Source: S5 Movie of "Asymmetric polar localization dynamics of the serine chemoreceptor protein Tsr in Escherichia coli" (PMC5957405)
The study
The authors image a fluorescent fusion of the membrane chemoreceptor Tsr in living E. coli, combining photobleaching with single-molecule imaging, to ask how Tsr comes to be located at the cell poles.

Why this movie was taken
It is one of several movies of about 1 min used to map where Tsr-Venus resides. The strain (K-12 BW36931) makes Tsr-Venus at a low level from a single chromosomal copy. Grey level is Venus fluorescence, excited at 488 nm just outside total internal reflection; there is no other marker. Living cells are stuck to polyethyleneimine-coated glass in glucose MOPS medium. Illumination is continuous, so Venus can bleach during filming. Single panel, a small crop; no scale or clock is printed. A companion movie is given as 30 frames per second; the rate here is not stated, and about half the frames are duplicates. The authors call a cell's brighter pole old and its dimmer pole young.

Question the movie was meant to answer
Where in the cell is Tsr-Venus signal found over time, does it move, and does its behaviour differ between regions of the cell?

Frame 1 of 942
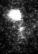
The serine receptor Tsr is an inner-membrane protein that spans the membrane as a homodimer. In other work, dimers group into trimers, which bind the kinase CheA and the adaptor CheW and pack into large arrays, mostly at the poles, where serine binding alters the phosphorylation signal sent to the flagellar motors. Each new receptor must enter the membrane somewhere and reach an array, perhaps by diffusing until it is captured, perhaps helped by membrane curvature or other polar factors. By making little Tsr-Venus, this strain lets receptors outside the arrays be seen as separate spots, so the movie can ask whether they move differently along the cell body than at a pole.

At the start, the cell holds most of its Tsr-Venus in one dense cluster at one end, probably the old pole by the authors' brightness rule. The cluster saturates the display, so neither its true size nor any movement inside it can be read. A much weaker spot lies away from it, probably in the lateral membrane, and could be one receptor or a small group. Fainter signal continues beyond that spot, barely above background. With no outline marker, the far pole cannot be placed, and one frame cannot show whether anything moves.

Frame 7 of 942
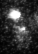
The lateral Tsr-Venus spot stays on in every exposure, which makes it more likely to be real receptors than a noise peak. It keeps about the same distance from the bright pole and creeps sideways by roughly half its own width while the polar cluster stays put, so stage drift is an unlikely cause. With so few photons, though, noise alone could shift its apparent centre this much. If the movie lasts about a minute, this interval is only a fraction of a second. In other work, bacterial membrane proteins of this kind diffuse slowly enough to move about one spot width in that time, so slow diffusion and temporary trapping both fit.

The polar cluster's saturated area is somewhat smaller than at the start, probably early Venus bleaching rather than receptors leaving, since no spot can be followed out of it. Weak, shifting signal further along the body may come from faster or out-of-focus receptors, but cannot be tracked.

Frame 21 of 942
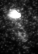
The lateral Tsr-Venus signal is now mobile and changing while the polar cluster holds its place, the first clear difference between the two regions. The compact lateral spot weakens, then two patches are present at once, one near the original position and one farther from the pole. The brightest signal afterwards lies on the farther side, and by now only broad, dim patches remain. If the movie lasts about a minute, this took roughly one second.

More than one receptor or small group is probably diffusing in the lateral membrane, smeared within each exposure. Bleaching or blinking of one Venus while another moves into focus would look similar, so the patches cannot be joined into one track. The spot's loss weakens the idea of lasting trapping there. None is seen joining the pole.

The saturated polar area has not kept shrinking, so its small early change is poor evidence for bleaching. Its stability fits receptors held in an array, but saturation would hide exchange.

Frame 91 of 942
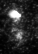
Tsr-Venus outside the polar cluster gathers far from the pole, stays there for a while and then disperses, over about four or five seconds if the movie lasts a minute. The broad patches first give way to a compact, brighter spot well away from the pole. It holds nearly the same place for about two seconds, alternately tightening and spreading. That signal then breaks up into a weak, patchy band reaching back toward the pole, and finally a looser patch appears at a similar distance from the pole, displaced sideways.

A few receptors or small groups are probably diffusing in the lateral membrane. The two-second stay fits brief local confinement or slow diffusion of a small group; in other work, inner-membrane proteins in E. coli often diffuse at only 0.01-0.1 square micrometres per second (PMC3485324). Focus, blinking and low photon counts could add to the changes, so the later patch need not be the same receptors.

The polar cluster stays in place, but its saturated area falls by about a quarter, most simply because Venus bleaches. A small patch now lies beside it, but no receptor can be followed into or out of the cluster, so capture is not shown.

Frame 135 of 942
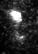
Tsr-Venus is now favouring one region far from the bright pole, over about three seconds if the movie lasts a minute. The patch there keeps nearly the same distance from the pole while it shifts sideways and alternates between compact and spread, ending as a small bright spot with a dim arm. Little signal lies beyond it, so this is probably near the young pole. That strengthens the earlier idea of local confinement, although a few receptors wandering within the curved cap would look much the same as loose, reversible trapping, and different receptors may light up in turn.

Between the two regions, receptors give only a faint, changing haze, as expected if they diffuse too fast to form sharp spots.

The old-pole cluster stays anchored, but its saturated edge now bulges toward the cell body. A smaller bump there came and went earlier in the interval, so this could be receptors moving along the cluster's flank or intensity fluctuation near saturation; it does not show capture.

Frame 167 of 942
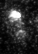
Tsr-Venus in the region far from the old pole gathers and then disperses, over about two seconds if the movie lasts a minute. The small spot becomes compact, then a brighter, broader patch, then an even haze. A new spot appears on the opposite side of that haze, and the signal finally breaks into an open, dim arc whose brightest part lies closer to the old pole than before. Several receptors are probably diffusing over the curved membrane there, brightening when they overlap or slow down. Blinking or focus changes could mimic this. The shift toward the cell body weakens the case for a fixed trap and fits a loosely bounded region better, still with little signal beyond it.

The old-pole cluster stays anchored. Its earlier bulge disappears, returns briefly and is lost again, so it was not stable capture. Weak patches keep changing beside the cluster on the cell-body side, perhaps mobile receptors near the array, but none can be followed into it.

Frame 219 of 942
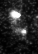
Tsr-Venus far from the old pole has gone from spread out to concentrated at one flank of the cell, over about three seconds if the movie lasts a minute. The arc first splits and thins into a broad haze, then two patches appear side by side. Only the one on the flank persists. Over nearly two seconds it tightens, with brief loosenings, from a hooked patch into a compact spot about as bright as any yet seen outside the old-pole cluster. While tightening, it creeps about one spot width toward the old pole and then nearly stops.

Several receptors have probably converged there, or a small group has slowed enough not to smear. Movement into better focus could also brighten it; bleaching could not. This revives the case for transient trapping, though at a site that need not be fixed. A dim haze beside the spot suggests other receptors remain mobile.

The old-pole cluster stays anchored and slowly loses saturated area, as bleaching would cause. Nothing can be followed between it and the spot.

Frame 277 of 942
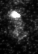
The receptors on the cell's flank keep returning to the same small region before they finally disperse, over about three and a half seconds if the movie lasts a minute. The compact Tsr-Venus spot loosens within a fraction of a second and shifts toward the old pole, thins to a streak, then tightens again almost where it began. It spreads and tightens at least twice more, staying within about one spot width of the site in nearly every exposure. It then opens into a patch across the cell's width. Now only haze remains along the body, ending in a thin, weak line.

Counting the time it took to form, signal has favoured this flank for about five seconds. That is better explained by a small group diffusing slowly, or by repeated weak trapping, than by unrelated receptors meeting by chance, though several receptors could be taking turns. The site is neither fixed nor lasting, so it is not a stable array. The terminal line may be receptors smeared along the curved cap, or noise.

The old-pole cluster stays anchored and keeps fading slightly. Weak patches appear beside it and fade into haze, with no traceable capture.

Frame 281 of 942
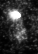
Tsr-Venus near the presumed young pole gathers and disperses again within two new exposures, about a quarter of a second if the movie lasts a minute. A compact spot with a short tail first appears close to the bright end of the earlier thin line, making that line more likely to have been real receptors than noise. By the next exposure the spot has given way to several patches spread across the cell's width and tapering away from the old pole. Several receptors are probably diffusing over the curved membrane there, so any slowing at the spot was very brief, though blinking could contribute.

The old-pole cluster stays in place, but its saturated area and surrounding glow enlarge abruptly just as the far patches brighten. The cluster, the far membrane and the glow beyond the cell at its old-pole end all gain about a third together. Brighter illumination is therefore the likeliest cause, with a focus shift less likely. Receptors are not being recruited, so the wider far signal need not mean more receptors.

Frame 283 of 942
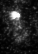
The far receptors' signal collapses within about one new exposure, some 0.13 s if the movie lasts a minute. The Tsr-Venus patches near the presumed young pole fade to a dim, broken haze as the old-pole cluster's saturated area shrinks back. Both regions brightened together and now dim together, which strengthens the view that focus or illumination briefly changed. Receptors leaving an array would not be expected to reverse so quickly, and bleaching would not explain the preceding rise.

Some diffusion is probably mixed in, since the remaining haze is arranged differently and a short, weak streak appears roughly midway between the two regions. It could be one receptor smeared as it moves through the lateral membrane, but it is little brighter than noise and cannot be linked to an earlier patch. The cluster stays anchored; a dimmer lobe on its cell-body side resembles its earlier edge fluctuations and does not show capture or release.

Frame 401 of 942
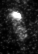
Mobile Tsr-Venus has spread over much of the cell body, over about seven or eight seconds if the movie lasts a minute. Receptors near the presumed young pole first give broad, patchy signal, then a compact spot at its far edge while another small spot lies near the old-pole cluster. Both spots are gone about a second later, leaving faint arcs. Signal gathers dimly near the far end again, then is brightest around mid-body, and finally forms a mottled band from beside the cluster to the far region.

Receptors are probably diffusing throughout the lateral membrane, with only brief slowing or overlap near the young pole. The bright mid-body phase weakens the earlier idea of confinement to that end, though different receptors may appear each time. Fluorescent receptors clearly remain despite continuous bleaching.

The old-pole cluster stays anchored, its edge only fluctuating. The nearby spot disappears without a traceable path into it, so capture remains unproven.

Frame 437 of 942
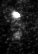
Mobile Tsr-Venus goes from a band along the cell body to a patch far from the old pole, over about two seconds if the movie lasts a minute. The band thins, a brief spot appears on one flank, and the signal then draws into streaks along the cell's long axis. Next, a chain of patches runs along the flank from beside the cluster, and a compact spot stands out there, nearer the old pole than the earlier flank spot. About 0.4 s later it is gone, and a broad patch dominates the far region.

Receptors are probably diffusing throughout the lateral membrane, slowing or overlapping only briefly. The flank spot lies close to a weaker patch of the chain, so one receptor may have lingered there, but blinking could explain its loss. Compact spots well away from the young pole further weaken the idea that slowing is special to that end.

The old-pole cluster stays anchored but dims: averaged over many exposures, its saturated area falls by about a quarter. Bleaching is the simplest cause, because no comparable signal is seen leaving it. The chain beside it does not show capture or release.

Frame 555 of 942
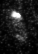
Tsr-Venus continues to appear transiently along the cell body, over about seven or eight seconds if the movie lasts a minute. Near the presumed young pole, a compact spot gives way to dim patches farther out. Signal then spreads along one flank and reaches the old-pole cluster while another spot flashes far away. From then on, patches and short tails cling to the cluster's cell-body side in most exposures for about two seconds, changing shape from one to the next, before fading to haze. This is the most suggestive approach to the array so far. Receptors probably linger at its edge, but the cluster does not end brighter than before, and none can be seen merging with it.

Far receptors end as a short oblique band across the cell with little signal beyond, probably smeared over the curved young-pole membrane.

The old-pole cluster stays anchored but now looks elongated, in averages as well as single exposures. It may contain neighbouring arrays that become visible as Venus bleaches. Two distinct lobes in any one exposure could still be noise near the display limit.

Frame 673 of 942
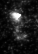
Tsr-Venus keeps moving through the lateral membrane but lingers again at one far flank, over about seven or eight seconds if the movie lasts a minute. The oblique band becomes a broad patch on that flank. The brightest lateral signal then stays within about a spot width there for ten successive exposures, a little over a second, disperses, and re-forms a little nearer the old pole for roughly another second. It then loosens, and signal ends across the cell's width with two brighter points near the presumed young pole. One slowed receptor or small group could explain this, but different receptors could also visit in turn. The stay is shorter and dimmer than the earlier one on this flank, so it supports brief slowing, not a stable array.

Closer to the old pole, mid-body spots give way to a wedge of haze against the cluster, which fades as the cluster's cell-body side brightens. Inward diffusion is possible, but no receptor can be traced into it.

The anchored cluster keeps nearly the same brightness throughout, so its fading has paused. It looks wedge-shaped only in the last view, and this is probably a fluctuation.

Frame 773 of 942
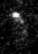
The old-pole cluster loses about a fifth of its visible Tsr-Venus signal within about three seconds, and its saturated area almost disappears, over an interval of about six seconds if the movie lasts a minute. Signal near the presumed young pole does not dim with it, so a general change of focus or illumination is unlikely. No matching gain appears in the lateral membrane, so bleaching is the simplest cause, though receptors released and then bleached or lost from focus cannot be excluded. The cluster remains anchored and elongated; it sometimes looks two-lobed, but not consistently.

Receptors probably also diffuse close to the array. A patch on one flank beside the cluster is followed by weak and then thicker tails at nearly the same place. Signal then switches to the opposite flank, ending as a compact spot about one spot width farther from the cluster, joined to it by haze. Slowing at the edge, release, and visits by different receptors would look the same.

Near the presumed young pole, the brightest far signal stays within about a spot width for two seconds, alternately compact and loose. It then disperses, at one point as two spots side by side, leaving a dim patch along one flank.

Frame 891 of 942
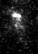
Mobile Tsr-Venus shifts from the far half of the cell toward the old pole, over about seven or eight seconds if the movie lasts a minute. The flank spot beside the cluster first stays, as a spot or tail, for nearly a second and then fades. Haze builds across the cell's width farther out, mostly leaving a dark gap before the cluster for about three seconds. Receptors were probably spread over the far membrane, moving too fast to form spots. Signal then grows at mid-body, first as a curved patch and then as haze, and finally as an arched patch near the cluster that persists while the far region loses nearly half its signal. Net diffusion toward the old-pole half is likely, although a slight tilt in focus could also favour that half.

The cluster stays anchored and, in averages, brightens by about a tenth as the far signal falls. Some receptors may have joined it, but glow from receptors lying beside it would add to the same region, and none can be traced in. With little display saturation left, the cluster is clearly elongated. Averages hint at two brightness peaks, a modest case for neighbouring arrays.

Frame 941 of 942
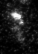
Tsr-Venus stays mostly in the half of the cell nearer the old pole, ending as a compact spot on one flank beside the cluster, over about three seconds if the movie lasts a minute. The patch near the cluster lasts nearly another second before it loosens into haze. A spot then appears on the opposite flank near the cluster, moves or is replaced farther out, and a streak precedes a spot that lies closer to the cluster in the last exposures. The final spot is bright for this late stage but dimmer than the far spots early on. Its flank site has been visited several times before, so receptors may slow briefly there. The back-and-forth fits diffusion better than directed transport to the pole, and different receptors could contribute. Only dim signal joins the spot to the cluster, so capture remains unproven.

Farther receptors form only weak haze toward the presumed young pole, showing that some fluorescent Tsr still occupies that membrane.

The old-pole cluster ends where it began, as expected for receptors held in arrays. It is far less saturated than at the start, as bleaching would cause, and still elongated. Two lobes are not consistently resolved.

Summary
Tsr is an inner-membrane serine receptor. In other work, trimers of its dimers join CheA and CheW in large, mostly polar arrays. Throughout this movie Tsr-Venus shows two states. A dense cluster, probably at the old pole, stays anchored, as expected for receptors held in arrays. Elsewhere, weaker signal rearranges within fractions of a second to seconds, probably as several receptors or small groups diffuse in the lateral membrane. If the movie lasts about a minute, a lateral spot (0 s) gives way to signal that stays far out for about two seconds (near 2-4 s). Signal then favours the presumed young pole (near 6-9 s) and one far flank (about 12-17 s). It next spreads along the body, with shorter stays on the flank (near 38-40 s) and near the young pole (43-45 s). From about 54 s it lies mostly in the half nearer the cluster. The cluster fades in stages, losing at least half its visible signal, most simply by bleaching. A brief rise of everything near 18 s was probably illumination. A companion movie with the same number of frames lasts 31 s by its own clock, so these times could be about twice too long.

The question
This movie answers it partly. Most Tsr-Venus signal is in one persistent polar cluster; a smaller, changing share lies along the body and toward the presumed young pole. Frames 1, 135, 219, 555 and 941 show the contrast: the cluster remains while spots, patches and haze outside it change position. Lateral receptors therefore appear mobile but not uniformly so: in several episodes the signal kept to one small region for one to five seconds, mostly in the far half, before dispersing. This fits slow small groups or temporary binding, and back-and-forth shifts argue against directed transport. The movie does not show how receptors reach the pole: no spot can be followed into or out of the cluster, and saturation hides exchange for most of the movie. Few photons, overlapping receptors and no cell outline prevent measuring diffusion.

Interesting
First, signal lingers at particular places: the far flank (frames 193-275), the young-pole region (frames 101-151 and 675-707), and later a flank beside the cluster (frames 775-787 and 935-941). Receptors may bind or slow there as small groups, or the steep side membrane may project many positions into one. Lingering is fairly certain, its cause is not. In other work, small receptor complexes differ in mobility between pole and side membrane (PMC6202326). Faster tracking in three dimensions, with and without CheA and CheW or with trimer-defective Tsr, could separate these.

Second, late in the movie far signal falls by nearly half while signal near the cluster rises and the cluster itself brightens slightly. Receptors may have diffused to the old-pole half and some been captured, or focus may have tilted. Confidence in a shift is moderate, in capture low. Photoactivating Tsr only in the far half and watching it arrive would test this.

Third, the presumed young pole is visited repeatedly but never keeps a stable cluster. It may not yet have nucleated an array, or one may lie out of focus. Confidence is moderate for the absence, low for the cause. Following cells of known pole age with a membrane outline and a CheA or CheW marker would test it.

